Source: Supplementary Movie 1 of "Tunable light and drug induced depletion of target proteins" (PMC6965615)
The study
The authors build recombinant E3 ubiquitin ligases in which the target-binding part and the catalytic part are joined by pairs of proteins designed to dimerize on blue light or a drug. Before building the light tool they tested such pairs in living cells.

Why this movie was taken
It tests the CIBN/CRY2 pair in the nucleus of a cultured BHK (hamster) cell. The cell carries three constructs: PCNA tagged with GFP and iRFP670, which marks DNA replication sites; CIBN fused to a GFP-binding nanobody, intended to anchor CIBN there; and the light-responsive PHR domain of CRY2 fused to mCherry. A 488 nm laser gives the blue light. Spinning disc confocal, one greyscale panel; the channel is not labelled but is probably PHR-mCherry. The clock runs from 00:00 to 11:13, probably min:s; frame intervals may vary. No scale bar; when the blue light was given is not marked.

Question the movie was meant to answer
Where is the PHR-mCherry signal in the cell, and does its distribution change over the recording, and if so how fast?

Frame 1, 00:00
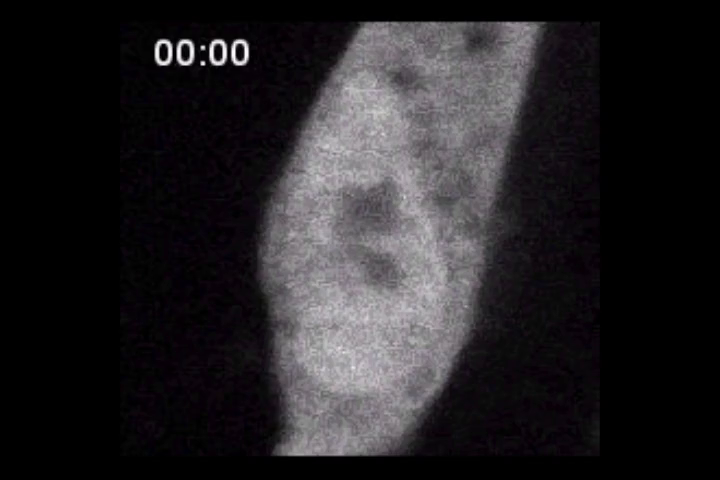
The cell is a BHK fibroblast in which a replication protein serves as an anchor. PCNA is a ring-shaped clamp that encircles DNA and gathers at replication sites in S phase, while a further pool stays mobile in the nucleoplasm. The nanobody should hold CIBN on GFP-PCNA, leaving PHR-mCherry as the free partner. From other work, the flavin in PHR absorbs blue light, and the resulting conformational change lets PHR bind CIBN within seconds; in the dark it relaxes over minutes. Lit CRY2 can also cluster with itself, so spots alone would not prove CIBN binding. The test is whether PHR leaves its diffuse pool for the PCNA-bound anchor.

At 00:00, PHR-mCherry (assuming this is that channel) appears largely unrecruited. It fills the cytoplasm and, about 1.4 times more strongly, the elongated nucleus, with no distinct replication-like foci. The two dark nuclear areas are probably nucleoli, whose dense interior holds less of the fusion, and the dark cytoplasmic patches are probably vesicles or organelles that exclude it. At roughly 85 kDa the fusion should cross nuclear pores slowly, so the large nuclear pool already in place could respond first, with cytoplasmic protein following. PCNA itself is not shown, so the cell's S-phase state is unknown.

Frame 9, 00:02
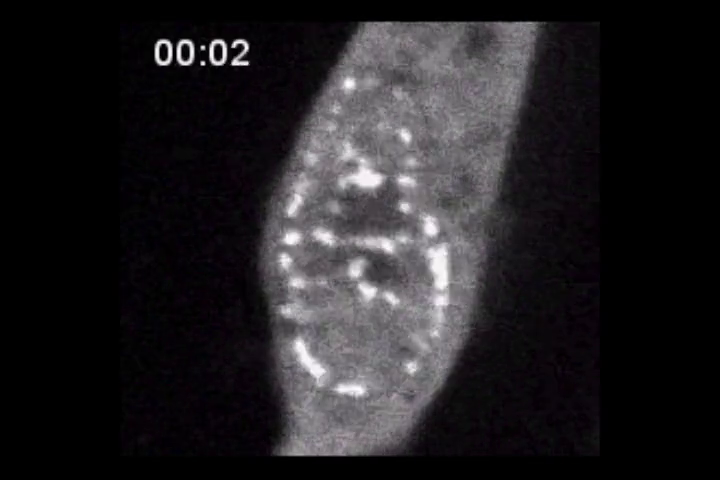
Blue light has probably just arrived, and PHR-mCherry has been captured onto the PCNA anchor within about two seconds by the clock. The nuclear pool was diffuse and now sits in bright foci and short bars lining the nuclear edge and the rims of both nucleoli, while the nucleoplasm between them has lost about a third of its signal and no longer exceeds the cytoplasm. That speed fits free PHR diffusing a few micrometres and binding CIBN already in place; new PCNA loading or protein import would be too slow.

The arrangement argues against simple CRY2 self-clustering, which should also give spots in the cytoplasm, where none appear; in other cells even fast-clustering CRY2 mutants take roughly half a minute to reach half their clusters [PMC5601944]. Peripheral and perinucleolar foci are instead typical of mid-S-phase cells replicating heterochromatin [PMC3447815], so this cell is probably in mid S phase, which the earlier note left open. PHR clustering could still strengthen the foci. The cytoplasm keeps nearly all its signal, so the foci draw on PHR already in the nucleus.

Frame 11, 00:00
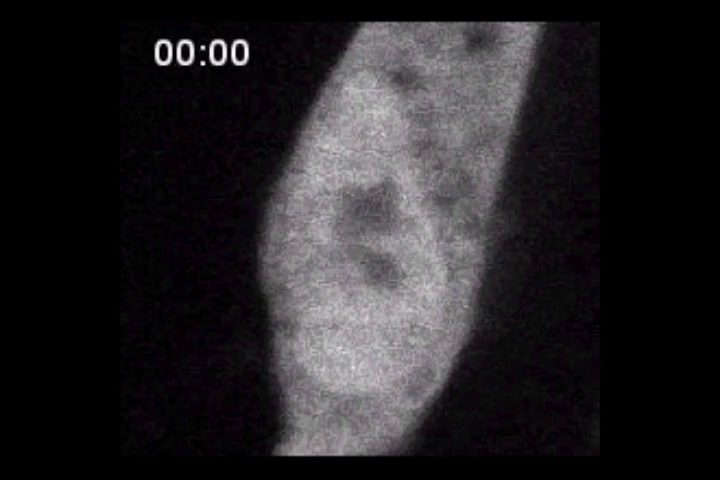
PHR-mCherry is shown once more in its diffuse, unrecruited state, but the cell has not released it: this is the same 00:00 image as at the start, and the 00:02 image between was only a brief flash shown out of order. There was no second dark period and no reversal here. The strongly filled nucleoplasm and dark nucleoli are the true state before capture.

Read in clock order, the pair supports the earlier account. Both nucleoli and the cell outline keep their places, so PHR moved onto sites within an unchanged nucleus. Along the nuclear edge, where a long bright bar lies at 00:02, the nucleoplasm before light is almost level and has no peak, so dark binding to CIBN is too weak to see there. The anchor appears essentially empty until PHR is activated.

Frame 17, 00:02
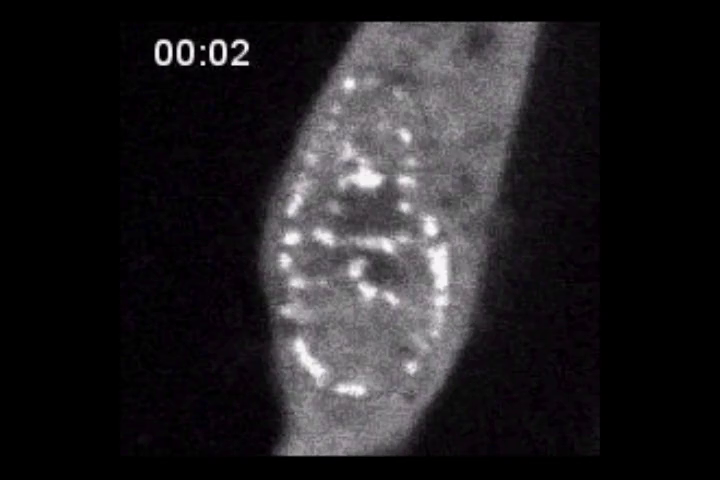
PHR-mCherry again goes from diffuse to concentrated at discrete nuclear sites within two clock seconds. This is the same 00:02 image that flashed by earlier, now in its proper order, so it is one capture event seen twice and not a replicate. The foci and bars lie along the nuclear edge and around both nucleoli. Two seconds is only the spacing of the images, and no intermediate stage is visible, so capture could be faster.

Capture is incomplete: just over half of the nucleoplasmic signal that will bind has gone. The nucleoplasm between the foci has dimmed to about cytoplasmic level but still holds PHR-mCherry. Some of this may be PHR that is not yet activated or has not yet met an anchor; some may be bound to CIBN on mobile, unloaded PCNA, which would stay diffuse. The nucleolar interiors remain dark, so PHR gathers at their rims, as expected for perinucleolar heterochromatin in replication. The brightest foci look saturated, so they cannot show how much PHR each site holds.

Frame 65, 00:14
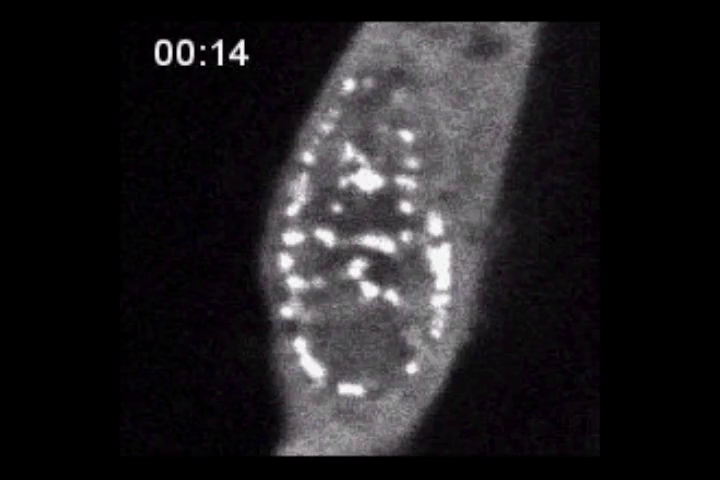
PHR-mCherry keeps draining from the nucleoplasm onto the PCNA-bound anchor, with most of the change in the first four to six seconds of this interval and little afterward. The peripheral and perinucleolar foci brighten, and faint ones become distinct, but they keep their positions, so existing sites are filling rather than new replication sites forming. This weakens the earlier idea that sites were already full at 00:02.

The nucleoplasm is now clearly darker than the cytoplasm, and the nucleoli stand out less against it. Bleaching alone would not dim the nucleus selectively, so the loss is mainly redistribution. The cytoplasm changes little and still has no spots: its PHR-mCherry is probably also activated, but lacks anchored CIBN and crosses nuclear pores too slowly to refill the nucleus. Capture within the nucleus thus outpaces import. The remaining nucleoplasmic signal may be inactive PHR, PHR on mobile PCNA, or out-of-focus light.

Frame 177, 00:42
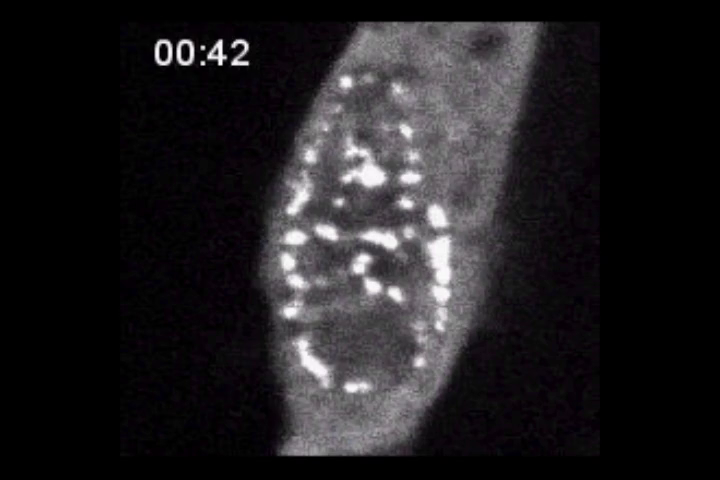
The PHR-mCherry distribution has reached a plateau: capture on the PCNA-bound anchor was essentially finished by about 00:14, and the nucleus now holds that state. Over these 28 seconds the same peripheral and perinucleolar sites stay bright, the nucleoplasm stays darker than the cytoplasm, and the cytoplasm still forms no spots. Binding and release are probably near balance, so individual PHR molecules may still be exchanging unseen. The nucleoplasm does not refill, which fits slow entry through nuclear pores, although any arriving PHR could also be captured at once.

Individual foci shift slightly and change shape. The long bar on one nuclear edge separates more clearly into beads, and a faint focus near the nuclear tip sharpens while some along the opposite edge fade. This is probably small chromatin or nuclear movement through the thin optical section rather than replication starting or ending; in other mammalian cells, replication foci persist for tens of minutes.

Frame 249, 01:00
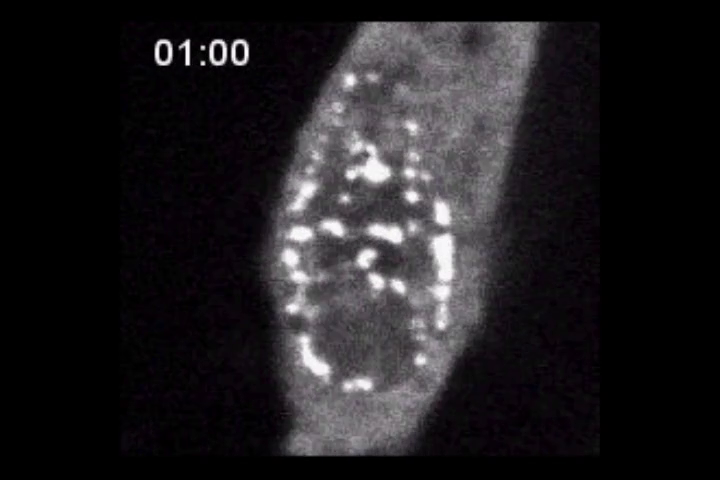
The recruited state holds through the first minute: PHR-mCherry stays on the PCNA-bound anchor, with no sign of net release. The large perinucleolar and peripheral sites remain bright, the nucleoplasm stays darker than the cytoplasm, and the cytoplasm still forms no spots. This fits a CRY2/CIBN complex that from other work lasts for minutes, possibly with continued blue light renewing it.

The foci keep their arrangement rather than wandering and coalescing into fewer, larger bodies, as free CRY2 clusters might; this favours attachment to a chromatin-bound scaffold. Most foci shift slightly together, so the nucleus has probably moved or rotated a little. In the last few seconds, small foci near the narrow nuclear tip fade while larger ones persist, probably because that end tilted out of the optical section; local unloading of PCNA is less likely. Beads in the long edge bar also blend together again, so their earlier separation was probably not a lasting change in replication.

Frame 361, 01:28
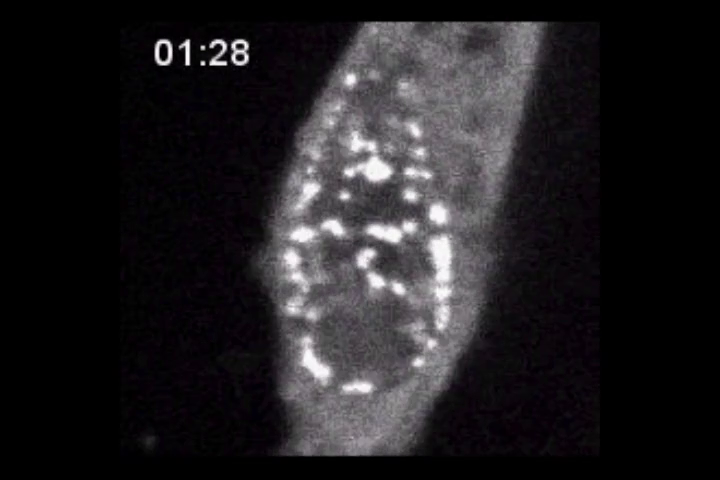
PHR-mCherry stays captured on the PCNA-bound anchor through nearly a minute and a half, but loading has ended and the free nuclear pool may just be starting to return. The main peripheral and perinucleolar sites remain bright and the cytoplasm still forms no spots, so nothing here suggests a slow second phase such as CRY2 self-clustering. The nucleoplasm is still clearly darker than the cytoplasm, yet creeps up from about 65% to 68% of it. The nucleolar interiors do not brighten with it, so stray out-of-focus light is an unlikely cause; slight release or slow import could be. Saturation of the brightest sites would hide a small loss there.

The changes at single sites are local. A faint focus at the end of a perinucleolar bar brightens within the first few seconds and then persists, a small focus becomes distinct on the nuclear edge beside the larger nucleolus, and the long edge bar narrows and looks more beaded. With neighbours keeping their order, chromatin or nuclear movement through the optical section probably explains these better than new replication sites.

The cell itself is alive and moving slowly: its margin pushes out a small, faint bulge beside the nucleus, while the opposite flank smooths. This probably reflects ordinary cortical activity, and such shape change could help shift the nucleus.

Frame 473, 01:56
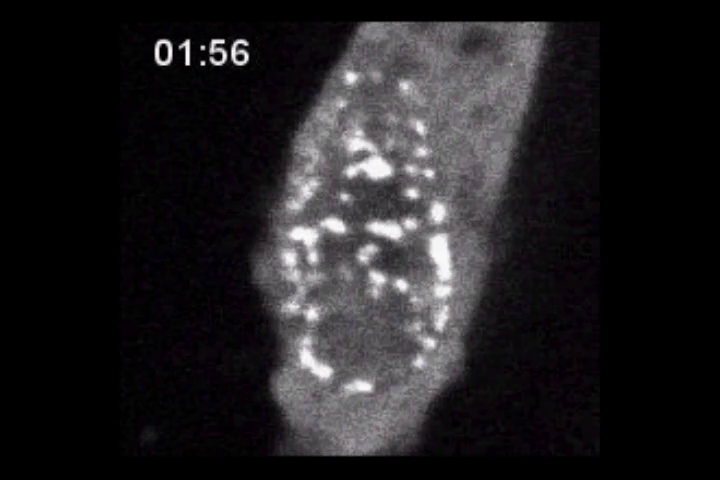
PHR-mCherry remains largely captured on the PCNA-bound anchor nearly two minutes in, while the free nuclear pool slowly refills and the cell's cortex becomes more active. The nucleoplasm climbs from about 68% to 73% of the cytoplasm, steadily enough to be real, and the nucleolar interiors stay dark, so out-of-focus light is not the cause. Slow release and slow import would both fit. The main nuclear sites keep their order and there are still no cytoplasmic spots. At single sites gains and losses balance: a second, inner row of foci sharpens gradually along the nuclear edge beside the first bulge, while a curved perinucleolar focus and a nearby edge bar weaken. This mixture suggests chromatin tilting through the optical section on top of any release, rather than sites starting or ending replication.

The bulge beside the nucleus fills with cytoplasmic PHR-mCherry. A second grows near the cell's narrower end from about 01:42, and a third becomes clear on the opposite flank by 01:56. These rounded outgrowths look like blebs, probably cytoplasm pushed out by actomyosin contraction where the membrane is weakly held. That makes my earlier "ordinary cortical activity" less certain; light stress is possible, but there is no unlit control here.

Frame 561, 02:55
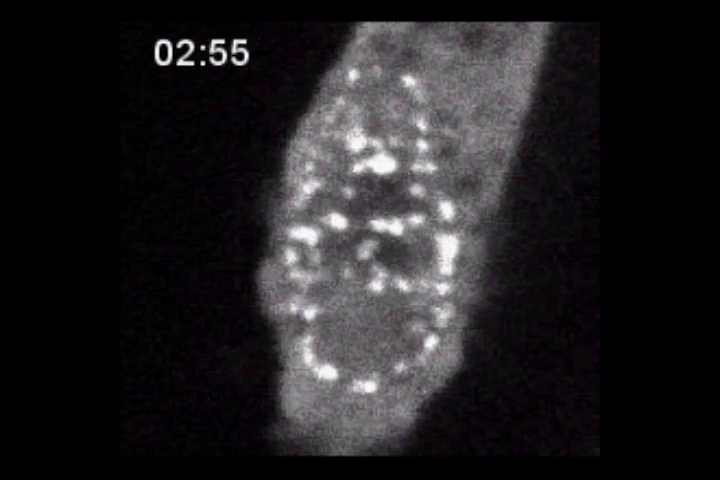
PHR-mCherry is beginning to leave the PCNA-bound anchor, while the cell margin behaves increasingly like a blebbing cortex. The nucleoplasm rises from about 73% to 90% of the cytoplasm. The nucleolar interiors hardly brighten and the cytoplasm loses less than a tenth of its signal, so out-of-focus light or cytoplasmic bleaching cannot explain most of this. Foci lose signal overall in the same period, which favours release, with slow import possibly adding to it. The clock jumps from 02:00 to 02:15 and images then come every five seconds, but refilling began earlier and keeps its pace, so the change does not date the end of blue light.

The main perinucleolar and peripheral sites keep their order, and the cytoplasm still forms no spots. The curved perinucleolar focus and the inner row of edge foci fade gradually, the long edge bar becomes shorter and thicker, and a small focus emerges at the nucleus's broad end, so some chromatin tilting through the optical section is superimposed.

The bulge near the cell's narrower end flattens between about 02:25 and 02:55, while the one beside the nucleus stays rounded and a faint new one appears farther along that flank. Retraction within about a minute supports blebbing: in other cells, an actin cortex reassembles under the bleb membrane and its contraction pulls it back [PMC3989058].

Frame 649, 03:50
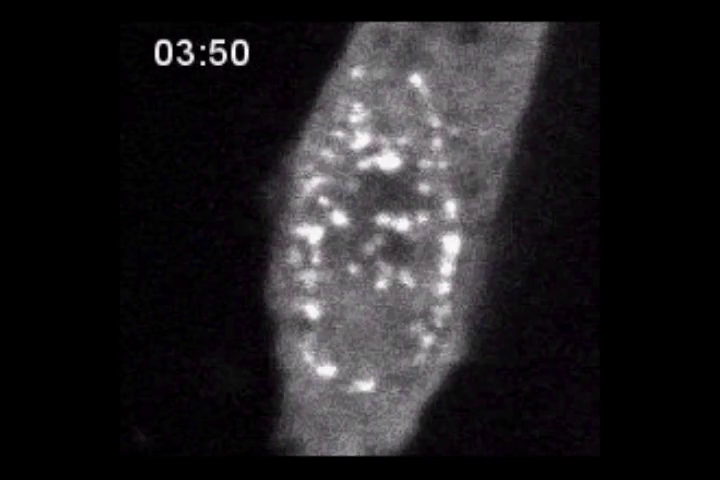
PHR-mCherry is being released slowly from the PCNA-bound anchor at almost four minutes, and the free nuclear pool has caught up with the cytoplasm. The nucleoplasm rises from about 90% of cytoplasmic brightness to equal it at the broad end and slightly exceed it at the narrow tip. The cytoplasm stays within a few per cent of its level, so bleaching there is not what closes the gap. About half of the foci are now at least a fifth weaker than at 01:28. Foci emptying while the nucleoplasm fills points to release; passive import could help up to parity but would not build an excess by itself.

The main perinucleolar and peripheral sites persist in order and no cytoplasmic spots form. The long edge bar thins into a row of beads, the curved perinucleolar focus fades further and edge foci at the broad end weaken. Meanwhile foci near the narrow tip sharpen and a small one emerges beside a perinucleolar site by 03:50. These few local gains show chromatin still tilting through the optical section on top of the general loss.

The bulge beside the nucleus flattens gradually and the flank becomes smooth, consistent with a bleb being retracted as its cortex re-forms. The cell thus appears to be recovering its outline, not deteriorating.

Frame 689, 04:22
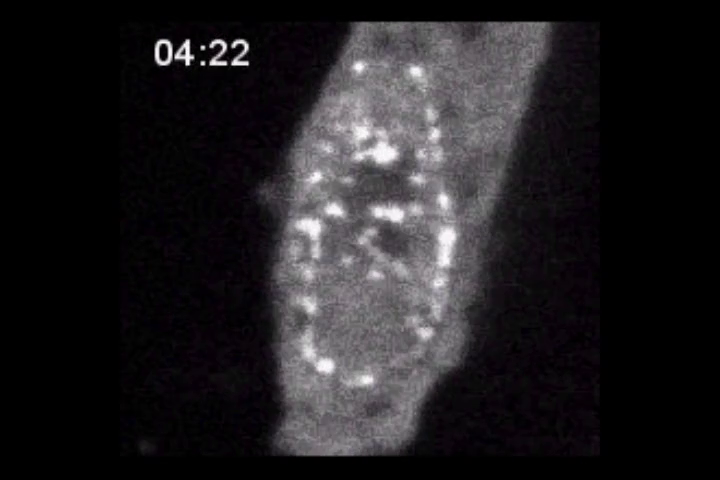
PHR-mCherry keeps leaving the PCNA-bound anchor beyond four minutes: summed focus brightness falls by about a sixth in this half-minute while the nucleoplasm climbs to roughly a tenth above the cytoplasm. The cytoplasm is steady, so its bleaching does not explain the rise, and an excess over the cytoplasm is more than passive import alone should give; release from the anchor is the likeliest source.

The main perinucleolar and peripheral sites keep their order as the nucleus shifts slightly toward its narrow end. Foci that had sharpened near that tip blur into a diffuse patch by 04:22, while the focus at the very tip brightens. Around the smaller nucleolus, separate foci give way to a faint line along the rim. Such local reversals fit chromatin tilting through the optical section better than replication sites switching on or off, and the shift probably exaggerates the loss.

The cortex has not settled, so my earlier reading of recovery was premature. A small, faint protrusion emerges from about 04:05 on the flank opposite the long edge bar, and a rounded, PHR-filled bulge forms beside the broad end by 04:22. Renewed blebbing is likely, probably driven by local contraction, and may help shift the nucleus.

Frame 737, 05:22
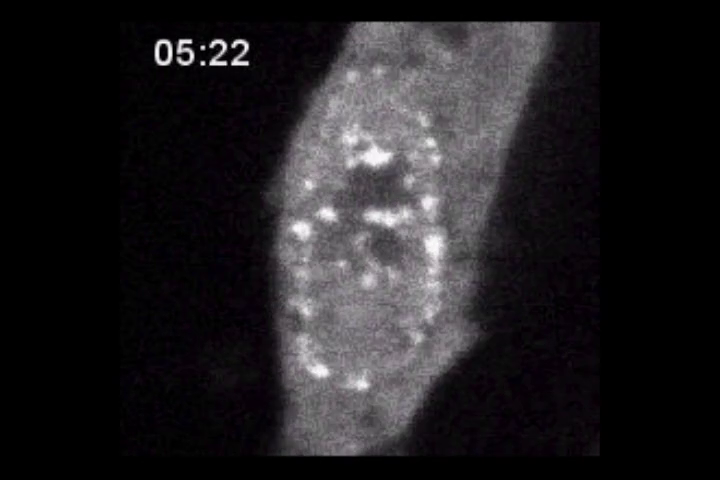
PHR-mCherry has now lost about half of its capture: near 04:50 the nucleoplasm has regained half of the signal it gave up at the start. By 05:22 it is about a fifth brighter than the steady cytoplasm, most strongly near the narrow tip, and summed focus brightness has fallen by a further quarter. Rising nucleoplasm and fading foci together show release from the PCNA-bound anchor. The larger nucleolus again stands out as a dark, excluding body because the nucleoplasm around it has refilled. From other work, CRY2 leaves CIBN over about five minutes once blue light stops [PMC5309899], so dark relaxation would fit, although the light timing is not marked.

Foci at the narrow tip fade steadily and the long edge bar shortens, while the main perinucleolar sites stay bright and the bar between the nucleoli fills out. This unevenness probably reflects chromatin tilting and the saturated display of the largest sites, on top of release.

The nucleus drifts back toward its broad end and sideways, most noticeably in the last ten seconds, as both nearby cell margins shift the same way. The small protrusion is largely lost by 05:22, while the opposite bulge becomes pointed. The cortex is probably contracting unevenly and carrying the nucleus along.

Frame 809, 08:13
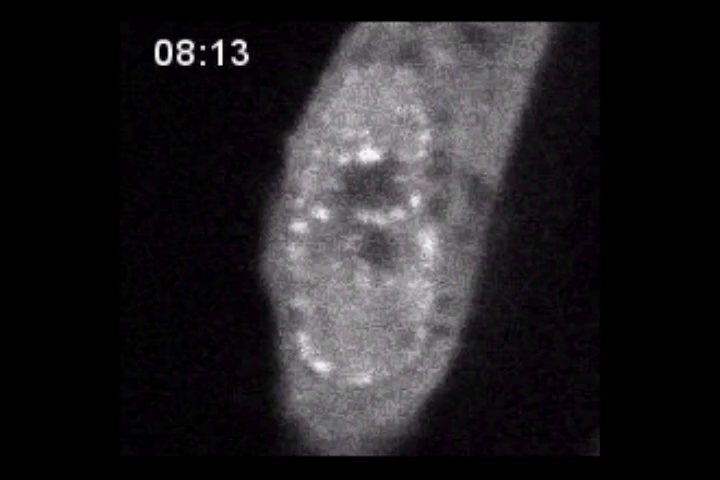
PHR-mCherry continues to leave the PCNA-bound anchor: foci dim at most sites while the nucleoplasm refills. The decline is gradual, modest up to about 06:02 and clear by 08:13, when the typical focus has about half the contrast it had at 01:28, the bar between the nucleoli is thin, the long edge bar is a soft patch and foci beneath the smaller nucleolus have almost gone. The nucleoplasm is now more than a quarter brighter than the cytoplasm and has regained nearly four fifths of what it lost, close to its state before light. The cytoplasm does not fall, so bleaching cannot produce this, and import alone would not empty the foci.

Minutes-long loss after seconds-long capture fits CRY2 relaxing in the dark, if blue light has stopped. The surviving foci keep their order, suggesting that the scaffold remains, but PCNA unloading is untestable without its channel.

The cortex keeps remodelling: the pointed bulge is absorbed by 08:13, the opposite flank pushes out beside the nucleus, and the cell's narrower end begins to round and draw in.

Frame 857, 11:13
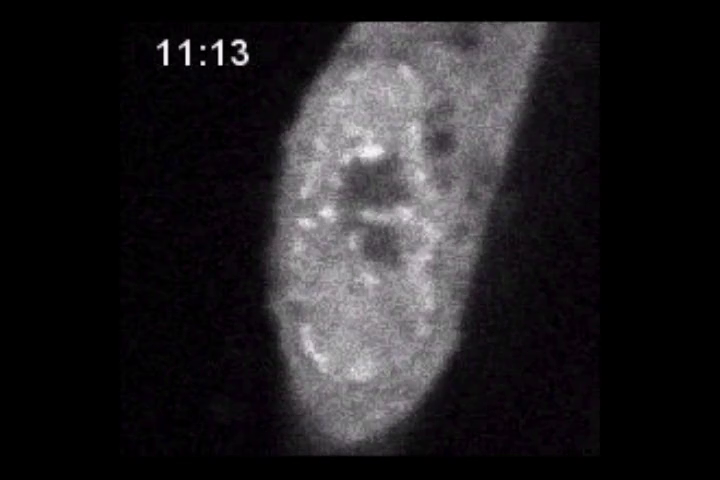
PHR-mCherry continues to leave the PCNA-bound anchor slowly, but release is incomplete when the recording ends. From 08:13 to 11:13 most foci lose contrast gradually: the arc at the nuclear end away from the nucleoli softens into a faint line, and the remains of the long edge bar spread into a weak band. The nucleoplasm is now about a third brighter than the cytoplasm and has regained about nine tenths of the signal it lost. Both nucleoli stand out as excluding bodies, close to the pre-light state. The mean signal of the whole nucleus ends where it began, as does that of the cytoplasm, so the same nuclear pool appears to have been captured and given back with little net import. A residue bound after several minutes fits CRY2/CIBN dissociation, which in other cells takes about five minutes [PMC5309899], though stray blue light could renew some binding.

The largest perinucleolar focus, the bar between the nucleoli and a nearby pair of foci keep their places, so the scaffold probably persists. Weak foci also return beside and beneath the smaller nucleolus, so their near-loss at 08:13 was partly focus, not only release.

The flank bulge beside the nucleus smooths while the cell's narrower end rounds up further and pulls back, probably continued cortical contraction.

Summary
In this cell, GFP-PCNA should hold nanobody-CIBN at replication sites, leaving PHR-mCherry as the free partner that blue light makes able to bind. At 00:00 PHR-mCherry (assuming this is the channel shown) is diffuse, about 1.4 times brighter in the nucleoplasm than in the cytoplasm, with nucleoli excluding it. By 00:02 it has gathered at foci along the nuclear edge and nucleolar rims; the brief return to 00:00 is one image shown out of order, not a reversal. By about 00:14 loading is nearly complete and the nucleoplasm has fallen to two thirds of the cytoplasm, so PHR was drawn from the nuclear pool faster than import could replace it. The sites keep their order over the following minutes, as expected for a chromatin-bound scaffold. The nucleoplasm begins to refill between about 01:00 and 01:30, matches the cytoplasm by about 03:50 and has regained half its loss near 04:50, while foci fade. The cytoplasm stays nearly constant, so this is mainly release and not bleaching. The slow loss probably reflects CRY2 relaxing in the dark. At 11:13 weakened foci remain and about nine tenths of the nucleoplasmic loss is recovered. Meanwhile the cell margin forms and withdraws bulges.

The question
PHR-mCherry starts diffuse throughout the cell, moves onto discrete nuclear sites within two seconds, is near its maximum by about 00:14, and largely returns to a diffuse state by 08:13–11:13. The movie clearly answers where the signal is and how fast it gathers: compare 00:00, 00:02 and 00:14. It also shows that the distribution reverses (04:22, 08:13, 11:13): half of the nucleoplasmic signal is back about five minutes after capture. Because the end of blue light is unmarked and the brightest foci are saturated, that is not yet a dissociation half-time. The mechanism is only partly shown. The pattern supports capture on PCNA, but GFP-PCNA is not displayed and there is no control lacking CIBN or blue light.

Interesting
Foci line the nuclear periphery and nucleoli (00:14), which suggests mid S phase with heterochromatin replicating. I am fairly confident of this. Imaging iRFP670-PCNA with an EdU pulse would test it, and cells in other S-phase stages should recruit PHR in different patterns.

The nucleoplasm empties below the cytoplasm while the cytoplasm changes little and forms no spots (00:14–01:28), and the nucleus as a whole ends with about the signal it had at the start (11:13). The nuclear envelope therefore probably confines recruitment and release to the nuclear pool. I am fairly confident for the first minute and moderately for the rest, as saturated foci hide the nuclear total in between. Photobleaching the cytoplasm or adding nuclear import or export signals to PHR would test this.

Rounded bulges come and go from about 01:28 to 08:13, and the cell's narrower end has rounded by 11:13. These may be contractile blebs, from light stress or the normal behaviour of this cell. That they are blebs is likely, but a link to light is only a guess. Unlit and construct-free cells, and a myosin or ROCK inhibitor, would separate the possibilities.

